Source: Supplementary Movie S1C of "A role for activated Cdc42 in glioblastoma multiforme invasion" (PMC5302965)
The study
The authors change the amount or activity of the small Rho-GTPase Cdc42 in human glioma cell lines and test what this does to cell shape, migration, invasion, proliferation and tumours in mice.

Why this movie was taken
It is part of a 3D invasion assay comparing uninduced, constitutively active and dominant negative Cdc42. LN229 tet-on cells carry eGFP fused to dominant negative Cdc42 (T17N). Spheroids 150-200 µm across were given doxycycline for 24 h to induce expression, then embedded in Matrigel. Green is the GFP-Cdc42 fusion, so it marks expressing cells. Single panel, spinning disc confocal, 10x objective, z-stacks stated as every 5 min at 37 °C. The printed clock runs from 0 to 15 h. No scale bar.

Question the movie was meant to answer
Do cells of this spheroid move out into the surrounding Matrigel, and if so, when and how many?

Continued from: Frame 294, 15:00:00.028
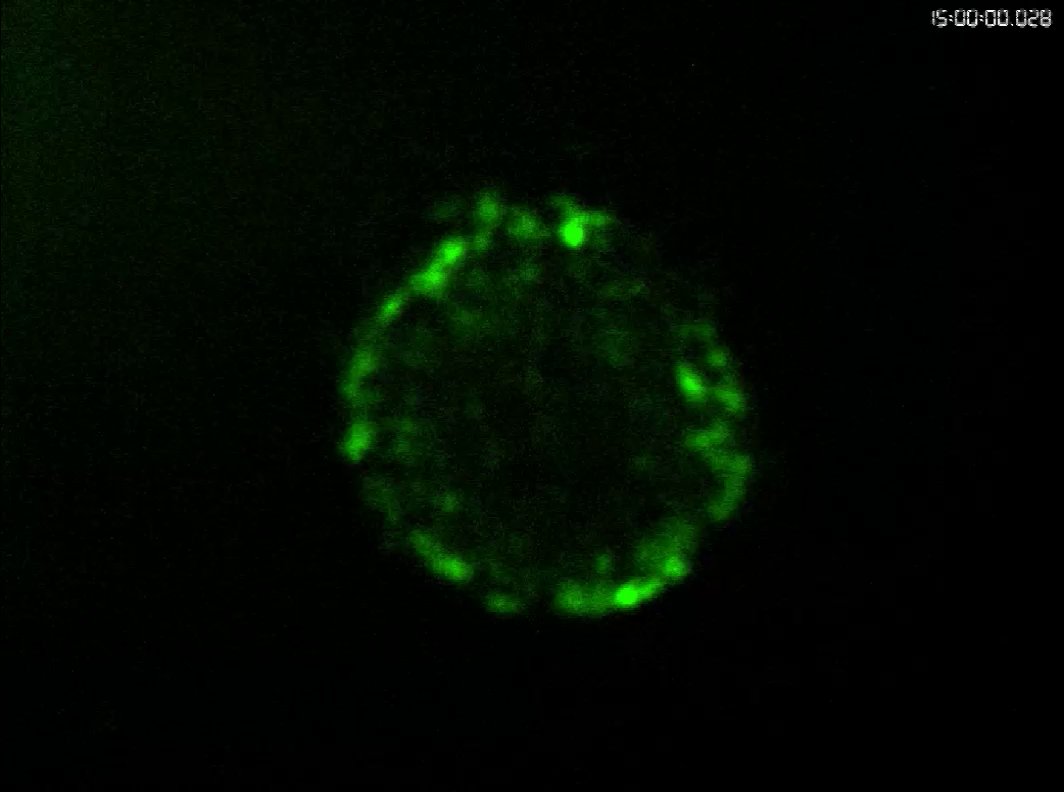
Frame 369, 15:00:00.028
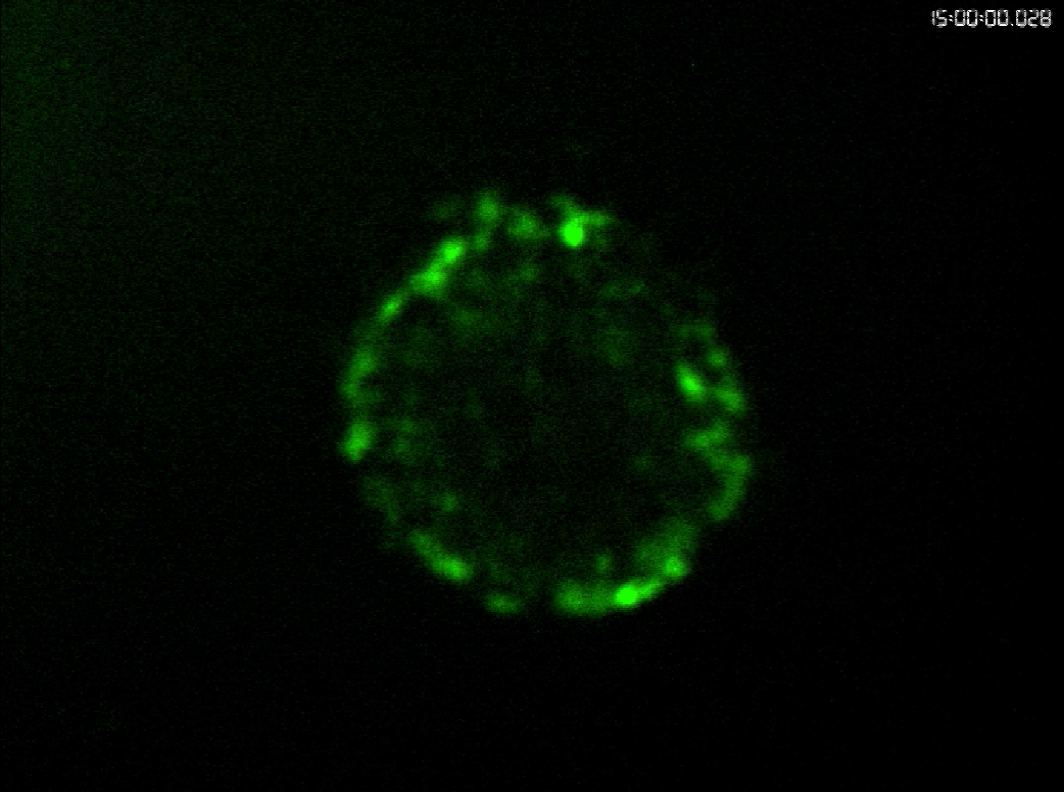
No biological time passes here: the clock stays at 15:00 and every border cell keeps the same shape and position, so this is the last image held on screen. The stillness says nothing about the cells, which were still remodelling up to that point and have not arrested.

The held image gives the endpoint: nearly all the GFP-Cdc42-expressing cells remain in a rounded shell, with short arms and an almost free lobe near the top, and one very dim body about two cell widths out in the Matrigel. For the expressing cells in view, then, the count is one probable escape and no bright cell clearly free. The cells could protrude and contract but rarely turned this into sustained outward traction, as expected if T17N reduces endogenous Cdc42 activity. Against the uninduced companion spheroid, with its many spread cells by 14:10, this reads as slowed invasion and not a complete block.

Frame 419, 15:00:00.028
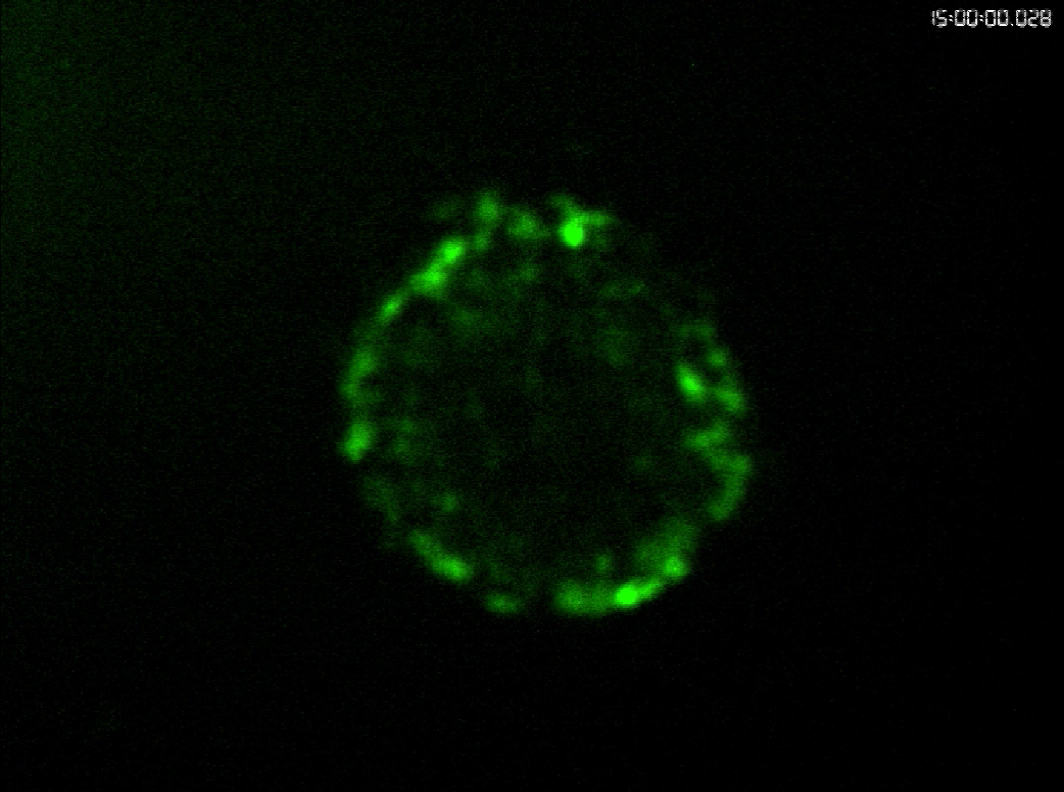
The spheroid shows no further biology here: the clock still reads 15:00, and every expressing border cell, including the top cell with its two short arms, keeps its shape and place. This is the same held image, so it adds no evidence that the cells have settled, stalled or died.

The endpoint therefore stands as before. Nearly all GFP-Cdc42-expressing cells remain in the shell after 15 hours in which they rounded, spread and protruded reversibly, while one dim cell has probably moved a short way into the Matrigel. That pattern, motility with little lasting outward advance, fits T17N starving endogenous Cdc42 of its exchange factors, but the mechanism is inferred, since the movie reports where the fusion is and not how active Cdc42 is.

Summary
To invade, a glioma border cell must polarise outward, grip Matrigel through integrins, pull, and release its neighbours. Cycling of Cdc42 normally helps organise that polarity; T17N should keep endogenous Cdc42 largely inactive by occupying its exchange factors. At 0 h the spheroid is compact, with most expressing cells in the outer shell. Until 5:15 they round, stretch and rearrange there while the spheroid widens by only about 6%. From about 6:15 a blunt lobe appears at the lower pole, and by 8:55 the shell has moved out on several sides. From about 9:45 a very dim expressing body lies outside the top rim and moves slowly outward, reaching about two cell widths from the shell by 15:00. Meanwhile cells spread along the surface in a band that forms by about 9:50, breaks up by 13:15 and partly re-forms by 14:50. The top cell extends a short arm from about 10:15, and a neighbouring radial process forms from about 12:25, without either cell body advancing. Protrusion and contraction persist, probably through Rac and Rho pathways, while sustained outward traction is rare.

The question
Expressing cells move out very little: one dim cell probably leaves, from about 9:45, and no bright cell is clearly free by 15:00. A rounded lobe at the upper-left shoulder comes closest after that, almost separate from about 12:30. The lower-pole lobe (about 6:15 to 8:55) and the short processes near the top stay joined to the shell. The outlying body is faint, so it could be missed without brightening the frames, and it may have left the shell outside the optical plane. The companion movies give the scale: the uninduced spheroid puts out its first spread cells at about 8:20 to 9:10 and has many around most of its edge by 14:10, while the GFP-positive spheroid that sheds cells within 2 to 5 hours matches the active form. By elimination this supports the dominant negative identity here, and the authors also describe these cells as invading slowly. This is slowed invasion, then, and not a complete block. One spheroid per condition, bright field against fluorescence, and invisible non-expressing cells limit the comparison.

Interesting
1. The spheroid enlarges with little dispersal: its diameter is nearly 20% greater at 15:00 than at 0 h, about two thirds of the gain after 5:15. Proliferation or relaxing surface tension could do this; so could a focal plane nearer the equator. The wider outline is certain, true growth less so. Measure volume from full z-stacks, with a nuclear label and EdU.

2. Expressing cells form a more peripheral rim, and most of that change is complete by 5:15, before most of the widening: signal just inside the rim falls by about a third while the rim brightens. T17N might weaken cohesion and sort cells outward, but a focus shift could explain it. Confidence is low. Mix GFP-T17N cells with differently labelled parental cells and track both in 3D, with GFP alone as control.

3. The cell that probably leaves is among the dimmest. It may simply be out of focus, or cells with little T17N may keep enough Cdc42 activity to polarise outward. The second idea is a guess from one cell. Track escapes in 3D, measure the fusion in each cell with a second, constant label, and test whether escape falls as expression rises.

